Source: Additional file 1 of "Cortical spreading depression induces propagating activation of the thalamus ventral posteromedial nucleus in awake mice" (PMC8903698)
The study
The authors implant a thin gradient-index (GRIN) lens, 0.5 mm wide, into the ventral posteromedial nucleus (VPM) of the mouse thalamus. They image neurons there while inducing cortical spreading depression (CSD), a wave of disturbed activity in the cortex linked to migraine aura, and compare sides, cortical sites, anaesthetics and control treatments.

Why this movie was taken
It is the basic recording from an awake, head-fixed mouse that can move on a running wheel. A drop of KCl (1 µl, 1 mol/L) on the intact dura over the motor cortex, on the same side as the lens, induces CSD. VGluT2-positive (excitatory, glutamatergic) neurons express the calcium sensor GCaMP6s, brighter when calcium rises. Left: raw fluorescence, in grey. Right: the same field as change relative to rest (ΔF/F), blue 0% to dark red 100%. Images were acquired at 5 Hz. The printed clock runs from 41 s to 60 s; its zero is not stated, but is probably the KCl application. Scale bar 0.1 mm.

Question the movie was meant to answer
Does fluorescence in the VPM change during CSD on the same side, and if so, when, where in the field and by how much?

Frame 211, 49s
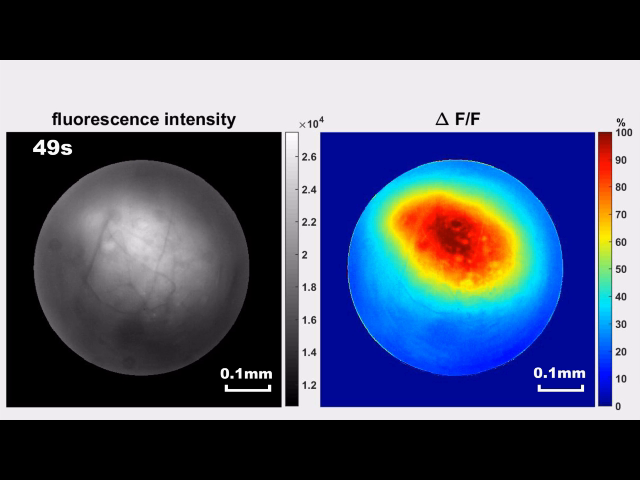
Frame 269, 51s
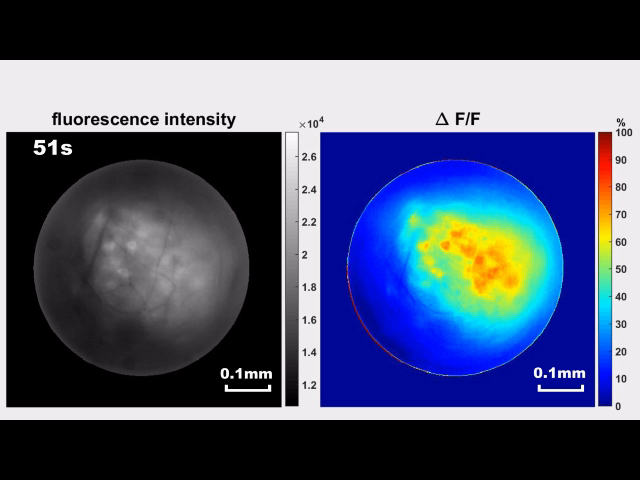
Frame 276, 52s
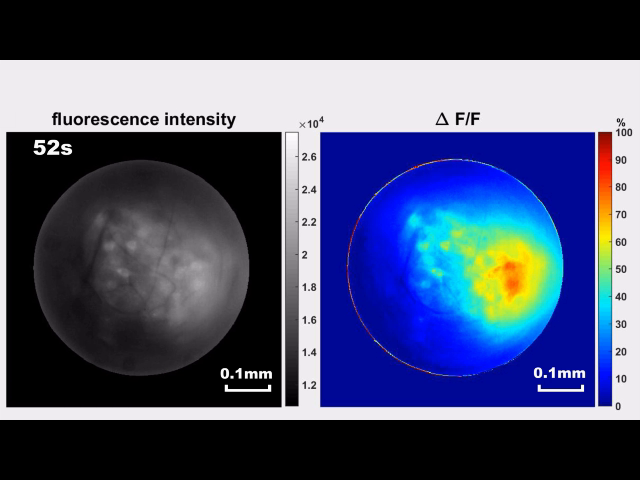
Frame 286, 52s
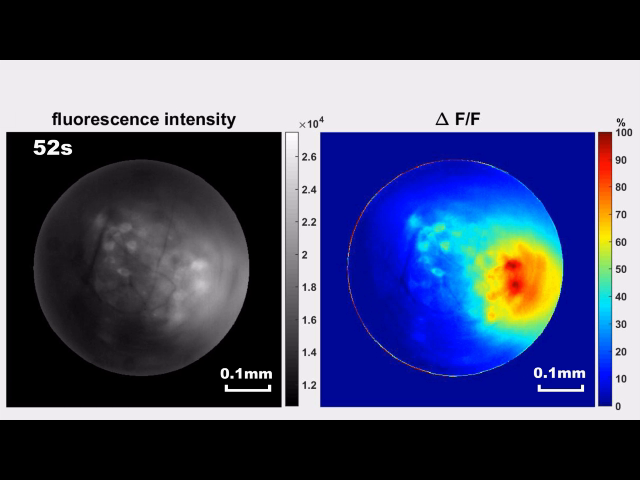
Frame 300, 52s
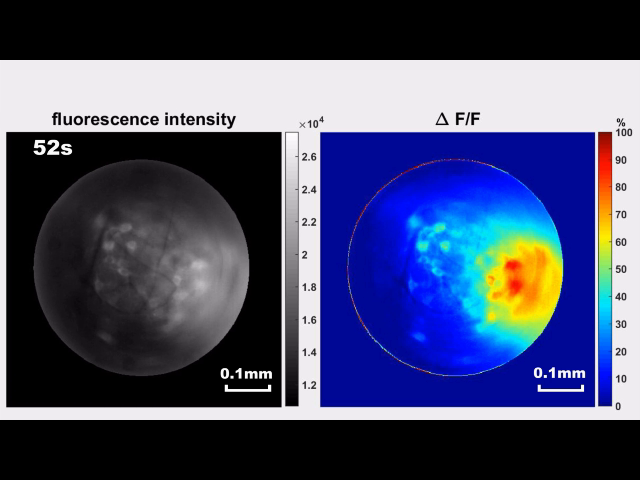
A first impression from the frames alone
The movement looks too fast for a scaled copy of the cortical wave, and each site is active too briefly for ordinary local spreading depolarisation. Seen in frames: the peak crosses the field at roughly 60 µm/s, and the notes estimate about 4 s above half maximum at most sites. Established knowledge: CSD travels tens of µm/s in cortex, and the whisker map is considerably smaller in VPM than in cortex. Spreading depolarisation usually keeps calcium high for longer than this. Inference: if the corticothalamic projection simply mapped a cortical front onto VPM, the thalamic image should move several times more slowly than the cortical front, yet here it moves at about cortical speed. A local front explains the speed but not the short duration. Possible ways out are an oblique cortical or thalamic front, divergent corticothalamic axons, or brief excitation of layer 6 cells just ahead of cortical depolarisation. The brevity fits the last of these. If the clock starts at KCl, the delay would also allow a wave to travel a few millimetres, but that zero is not stated.

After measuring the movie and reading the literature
Brief thalamic calcium wave during cortical spreading depression
In the one movie of this kind, a calcium signal crossed part of the mouse sensory thalamus within seconds during cortical spreading depression, briefer than expected for ordinary local spreading depolarisation and probably faster than a shrunken copy of the cortical wave; relay from cortex is the likeliest cause but was not tested.

Three tests would decide the cause: imaging the cortical front together with VPM, recording thalamic DC or potassium, and silencing layer 6. None exists here, so mechanism is inference. The measurements come from one response in one mouse.

As cortical spreading depression travels on the same side, excitatory VPM cells light up from upper left to lower right of a 0.5 mm field. The first reader's numbers stand. The bright centre moves at about 59 µm/s and each site stays above half height for a median 3.8 s. Vessels shift by less than 1 µm, and the contralateral movie has no comparable wave.

The motion is not one steady speed. The 3% rise spans 0.3 s across the field, 10% of peak fits 402 µm/s, and later thresholds 97-139 µm/s. Of 50 inner spots, the left 24 peak at a median 51.0 s and the right 26 at 52.4 s, so the order is real. Neighbouring sites share peaks, but left and right fluctuations correlate weakly (0.25 and 0.10), so I do not claim field-wide volleys, and a travelling pulse at 100 µm/s fits as well as fixed patches.

Ordinary local depolarisation fits this trial poorly. The cortical DC shift lasts about 50 s at half height and begins 30 s or more after the VPM peak, and the same figure sets clock zero at KCl (Fig. 3B by eye). Direct spread would need over 100 µm/s (inference). Direction reverses with cortical site in the mouse shown, and dural MK-801 abolishes the response, n = 8. But brevity and lead are not general: in 2 of 3 plotted trials VPM clearly leads, while with visual-cortex KCl the response is about 15-20 s wide and coincides with DC onset (Fig. 5D by eye).

A scaled copy also fits poorly, less firmly. Coordinates suggest 54-66 µm/s in cortex (inference). Whisker rows B and D are about 150 µm apart in VPM, and cortical spacing is roughly threefold larger (established knowledge), predicting near 20 µm/s. An oblique front or diverging axons would remove the mismatch.

Excitation relayed from cortex is therefore likeliest, about 60%. Brief firing ahead of depolarisation is known in rat cortex, and strong layer 6 drive excites VPM; the route is untested.

The source reports the spread, gives 3.47 mm/min, plots the brief traces and lists both cortical relay and CSD entering thalamus. All five figures were opened. What is left as new is an argument from duration and map scale, not a new phenomenon.

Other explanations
(a) Local spreading depolarisation in VPM (about 12%). For: 59 µm/s is a normal depolarisation speed, weak left-right correlation of fast peaks suits a moving source, a calcium undershoot follows, the Fig. 5D response is longer, and the authors leave it open, citing mutant mice. Against: 3.8 s width here, near-simultaneous first rise, path length, direction set by cortical site. Not excluded: no thalamic DC.
(b) Simple scaled map of a straight cortical front (about 12%). For: order depends on cortical site. Against: about 3-5 times too fast under stated assumptions. An oblique front would rescue it, so it grades into the best explanation.
(c) Indirect drive: release from reticular inhibition, rebound bursts, trigeminal or arousal input (about 13%). For: reticular activation in awake rats is cited by the source; layer 6 drive can suppress or enhance VPM. Against: no contralateral response, ordered site-dependent spread.
(d) Motion, focus or lamp artefact (about 3%). Against: vessel shifts below 1 µm, doubled fluorescence, cells visible in the wake, small motion signals in Fig. 3B.

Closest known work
PMC8903698 (opened): nearest, the source. Same wave, speed and candidate mechanisms; what is left as new is only the argument from duration and map scale, and the near-simultaneous first rise.
PMC10676372 (opened, passages): nearest independent paper. In rat cortex, SD is preceded by a brief increase in multi-unit firing, then silence. Same: brief excitation linked to SD. Different: anaesthetised cortex, no VPM in the passages read.
PMC12561208 (opened, passages): fMRI of optogenetic CSD-like waves involving thalamus; minutes long, no VPM cell timing.
PMC7262908 (opened, passages): cortical GCaMP7 waves in KCl CSD; second wave 27.6-33.7 µm/s; electrophysiology cited at about 3.9-4.5 mm/min. Cortex only.
PMC4661443 (opened, passages): GRIN voltage-dye imaging in mouse VPM, B2-D2 about 150 µm apart; map scale only.
PMC11045850 (opened, passages): layer 6 drive in awake mice suppresses or enhances VPM; no CSD.
PMC7851313 and PMC6220084 (opened, passages): no decisive information.
PMC10789028 (abstract only): SD in awake animals, cortical oscillations.
Hemiplegic-mouse and reticular-nucleus recordings are known here only as cited in the source.

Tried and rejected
Field-wide volleys: weakened; fast fluctuations correlate 0.70 within the left but 0.25 and 0.10 with the right, and spot maxima cluster only loosely. Fixed patches versus a travelling pulse: inconclusive; two fixed components explain 98.0% of the signal, a synthetic pulse at 100 µm/s gives 98.4%, at 60 µm/s 93.8%. Colour saturation: rejected, grey panel agrees. Motion or defocus: rejected. Repeated or spliced frames: only regular 5-fold duplication. Contralateral wave: none. Ten searches found no paper making the map-scale or brevity argument for VPM. That neuronal calcium in cortical CSD lasts longer was not verified in a paper; I used same-trial DC width, a different signal.

